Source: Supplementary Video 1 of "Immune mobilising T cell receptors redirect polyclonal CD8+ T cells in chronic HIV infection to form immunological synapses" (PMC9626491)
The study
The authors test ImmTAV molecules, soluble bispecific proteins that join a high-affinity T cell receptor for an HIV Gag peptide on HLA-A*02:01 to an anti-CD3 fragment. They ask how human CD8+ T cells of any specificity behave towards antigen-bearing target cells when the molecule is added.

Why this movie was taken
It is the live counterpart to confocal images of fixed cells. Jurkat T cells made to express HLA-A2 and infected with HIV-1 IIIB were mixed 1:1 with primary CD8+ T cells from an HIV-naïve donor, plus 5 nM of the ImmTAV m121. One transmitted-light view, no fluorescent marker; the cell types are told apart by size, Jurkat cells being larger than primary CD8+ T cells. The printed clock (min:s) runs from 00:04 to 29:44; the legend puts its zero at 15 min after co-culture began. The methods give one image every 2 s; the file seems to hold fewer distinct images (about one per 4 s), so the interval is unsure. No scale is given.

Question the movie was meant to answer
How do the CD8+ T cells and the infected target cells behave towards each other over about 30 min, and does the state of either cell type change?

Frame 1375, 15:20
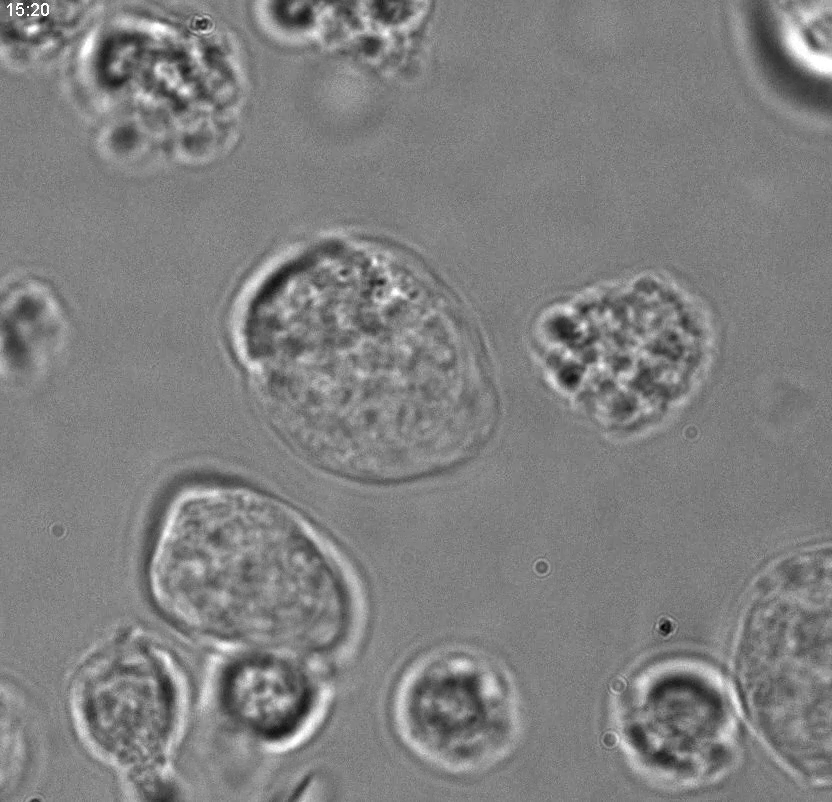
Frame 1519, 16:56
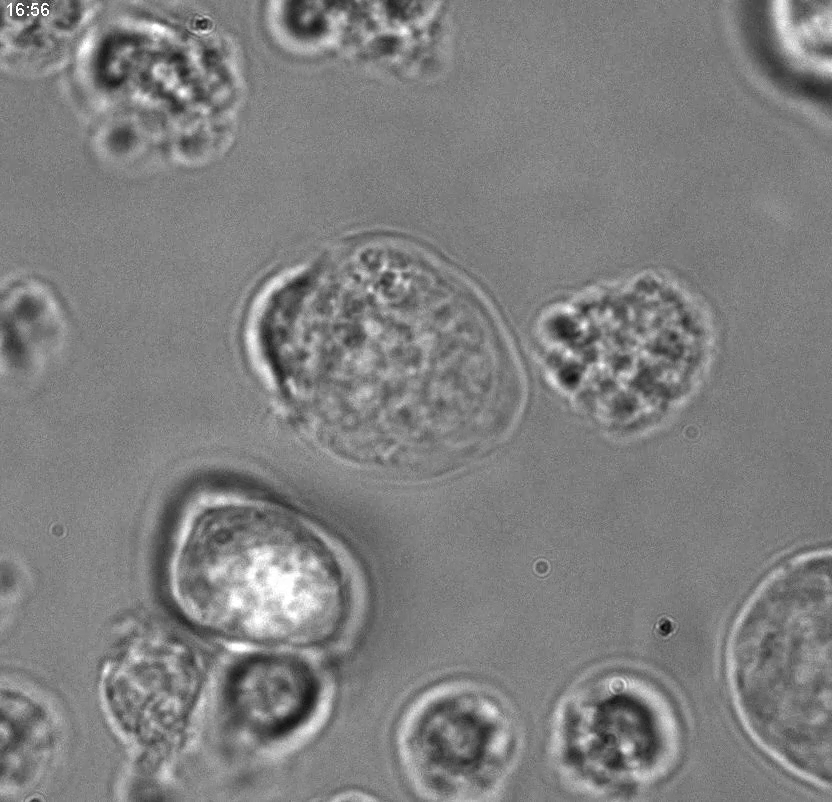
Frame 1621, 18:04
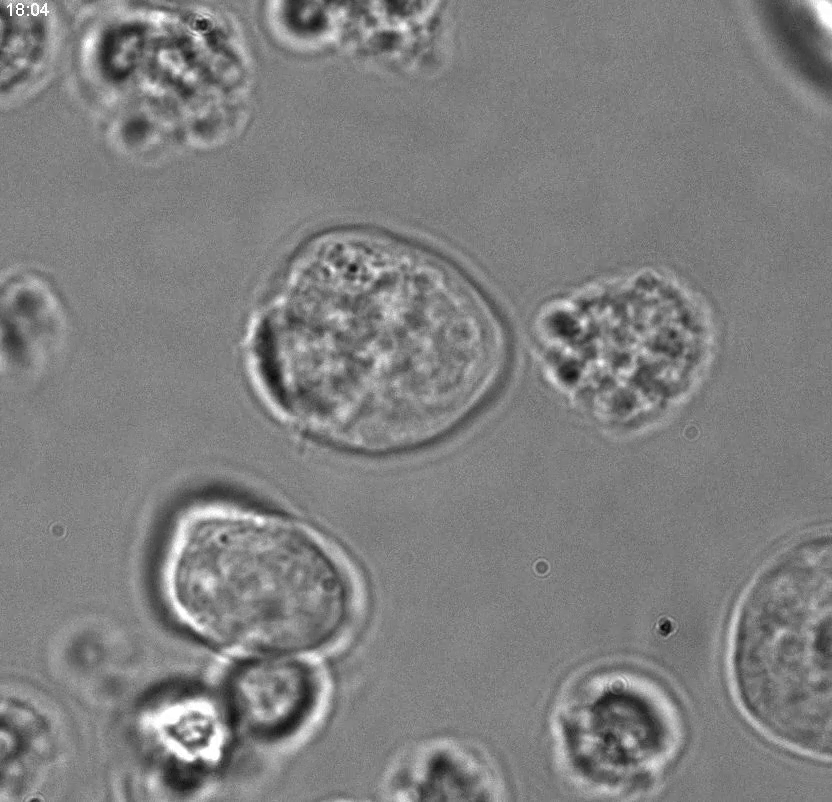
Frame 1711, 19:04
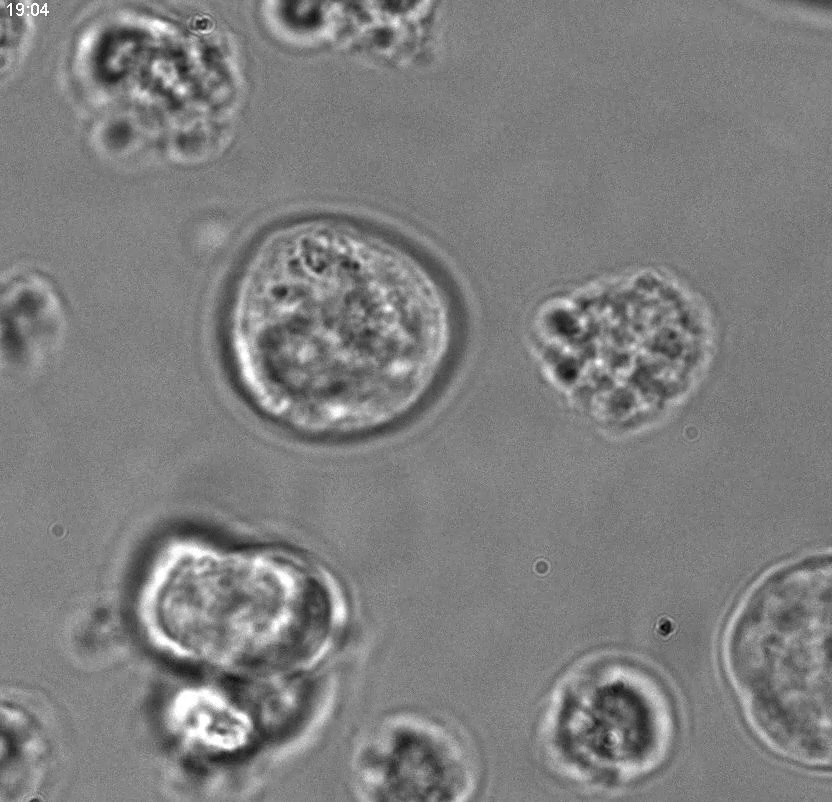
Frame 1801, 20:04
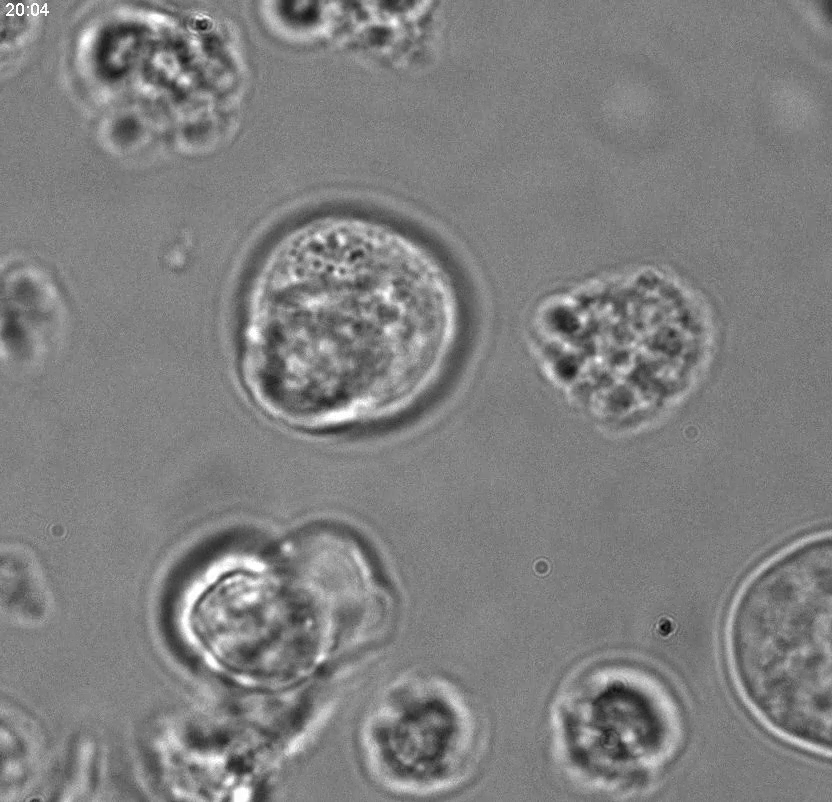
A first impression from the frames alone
Both targets pass through a similar phase of rounding and rim thickening about 4 min before the first bleb. Seen: the lower target develops a thick dark outer halo and a more angular, compact body by about 15:20, strengthening to 18:04, and blebs from 19:24. The upper target becomes compact with a darker rim from about 18:04 and blebs from 21:40. So each target shows roughly 4 min of lasting contraction before blebbing, although their T cells attached at different times. Known: raised cortical tension drives blebbing. Inference: lasting contraction could be an early, label-free sign that the target is committed, distinct from the long contact before it. Only two cells, and the halo also depends on cell height and focus.

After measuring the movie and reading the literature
Attacked cells round up minutes before blebbing
Two of two infected cells gripped by killer T cells looked thicker-edged for minutes before their membranes ballooned, but one of them had briefly looked almost as thick-edged six minutes earlier and lost that look again, so its appearance alone does not mark a doomed cell.

What could not be tested comes first. There is one field, two blebbing targets, no movie without m121, no z-stack and no caspase, calcium or myosin marker. Commitment to death and cortical tension are therefore untested.

The first reader proposed that both attacked Jurkat targets pass through a similar lasting contraction about 4 min before the first bleb. A dark halo does precede blebbing in 2 of 2 targets, but the sharp, whole-rim form with a lead near 4 min is seen in 1 of 2.

The upper target is that case. Around 17:50-18:30 its outline rounds and its halo widens from under 1 px to 9 px. It blebs at 21:40. The body inside the ring, T cell included, falls nominally 12-19%, a rough figure because the mask probably clipped the cell beforehand.

The lower target differs. Its halo creeps up from about 13:30, dips near frame 1421 and stays on the upper-left edge; the right rim changes little until 19:00. The body becomes angular. It blebs at 19:16-19:20, a lead of 2.5-6 min depending on threshold.

The stills missed one episode. From about 15:30 to 16:00 the upper target shows a halo of 6-8 px, almost as wide as the final one, and loses it by frame 1461. Both focus controls are flat then. Weaker halos accompany protrusion retraction earlier, and one edge cell gains and loses a thick halo without a visible bleb. So halo onset is not specific to imminent blebbing. Neighbours touching or releasing the cells may contribute.

Several results go against this reading. Body area did not clearly recover after the brief episode, so only halo and shape are shown to reverse. The other large edge cell had neither thick halo nor blebs. In the final phase one of two focus controls lost 16% of its sharpness, and halo width correlates with both controls at r = -0.55 and -0.63. The brief episode lasted under a minute and the final one almost four, so a persistence-based sign is not refuted; it is simply unsupported by two cells.

What remains is ordinary. Rounding and shrinkage already serve to recognise target death under killer-cell attack, and apoptotic contraction with blebbing needs caspase-cleaved ROCK1. Label-free classification of T-cell killing also exists. The paper reports blebbing and debris only; its one figure of this experiment, S3, skips from 15:00 to 27:08. New here is only an interval in one cell.

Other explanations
The rivals can act together, so figures do not sum to 100%.
1. Lasting contraction as a specific commitment step with a fixed lead near 4 min. For: halo before bleb in 2 of 2; lasting rounding with nominal shrinkage in 1 of 2; 1 of 2 other large cells neither had a thick halo nor blebbed. Against: no sharp onset and an unchanged right rim in the lower cell; halo loss in the upper. The brief episode does not refute a version that requires persistence. 12%.
2. Focus or stage drift. For: halo depends on focus; r = -0.55 and -0.63 with the two controls' sharpness; one control falls 16% in the final phase. Against: both controls are flat in the 15:30 episode, the other is within 2% throughout these phases, and the lower halo is uncorrelated (|r| below 0.2). Sole cause 5%; contributor to the slow final-phase trend 20%.
3. Mechanical lifting by neighbours: T cell moving over the upper target, a second T cell near the lower one, the upper target close to the lower one's top edge near frames 1221-1301, and parting from the granular cell at about 1611-1616. For: timing and one-sidedness. Against: the upper ring persists after parting. Contributor 40%.
4. Reversible sublethal hit, then a lethal one. For: a brief then a lasting episode in 1 cell. Against: no calcium, pore or caspase marker; similar halos at simple retraction. 7%.

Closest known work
Nearest: PMC6092488 (passages opened). NK cells kill HeLa cells; death is recognised by rounding and shrinkage after engagement, with blebbing also named, and reporters are cleaved about 20 min before death. Same: rounding/shrinkage as a visible sign of target death. Differs: adherent HeLa and NK cells, no rounding-to-bleb interval; it warns such changes are hard to see in suspension targets. What is left as new: only a roughly 3 min 45 s interval in one Jurkat/ImmTAV target and one brief, lost episode before it.
PMC8087448 (passages opened): ROCK1 cleavage by caspase is needed for forceful apoptotic contraction and blebbing. Differs: TNF/cycloheximide, mouse fibroblasts, force measured.
PMC8484462 (passages opened): label-free quantitative-phase classification of T-cell killing of melanoma cells. Differs: trained classifier, many cells, about 30-min windows.
PMC9047449 (passages opened): label-free dynamics of apoptotic shrinkage and shape. Differs: no T cell.
PMC8410835 (passages opened): additive, reversible sublethal CTL damage; passages read do not report reversible rounding. 
PMC9043813 and PMC6881447: passages opened, no rounding-to-bleb interval found.
Eight keyword searches surfaced no measurement of this interval; none targeted reversible rounding, so absence is weak evidence.

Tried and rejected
Outer-outline area as a contraction measure: includes the halo, flat. First halo removal gave inconsistent areas (38,000 then 54,000 px); replaced by rim crossing, itself clipped at about frames 1451-1605 and not rerun because the call limit was reached. Polar outer radius in a check unstable, not used; its small 12.5-min upper peak was not reproduced in a check. Lower-target area: watershed merged neighbours. One script returned nothing. Whole-field focus: excluded for the 15:30 episode, not fully for the final phase. Fixed 4-min interval: rejected, 1 of 2. Apparent upper area fall at about 8.4 min: loss of contact with the granular cell in the mask.

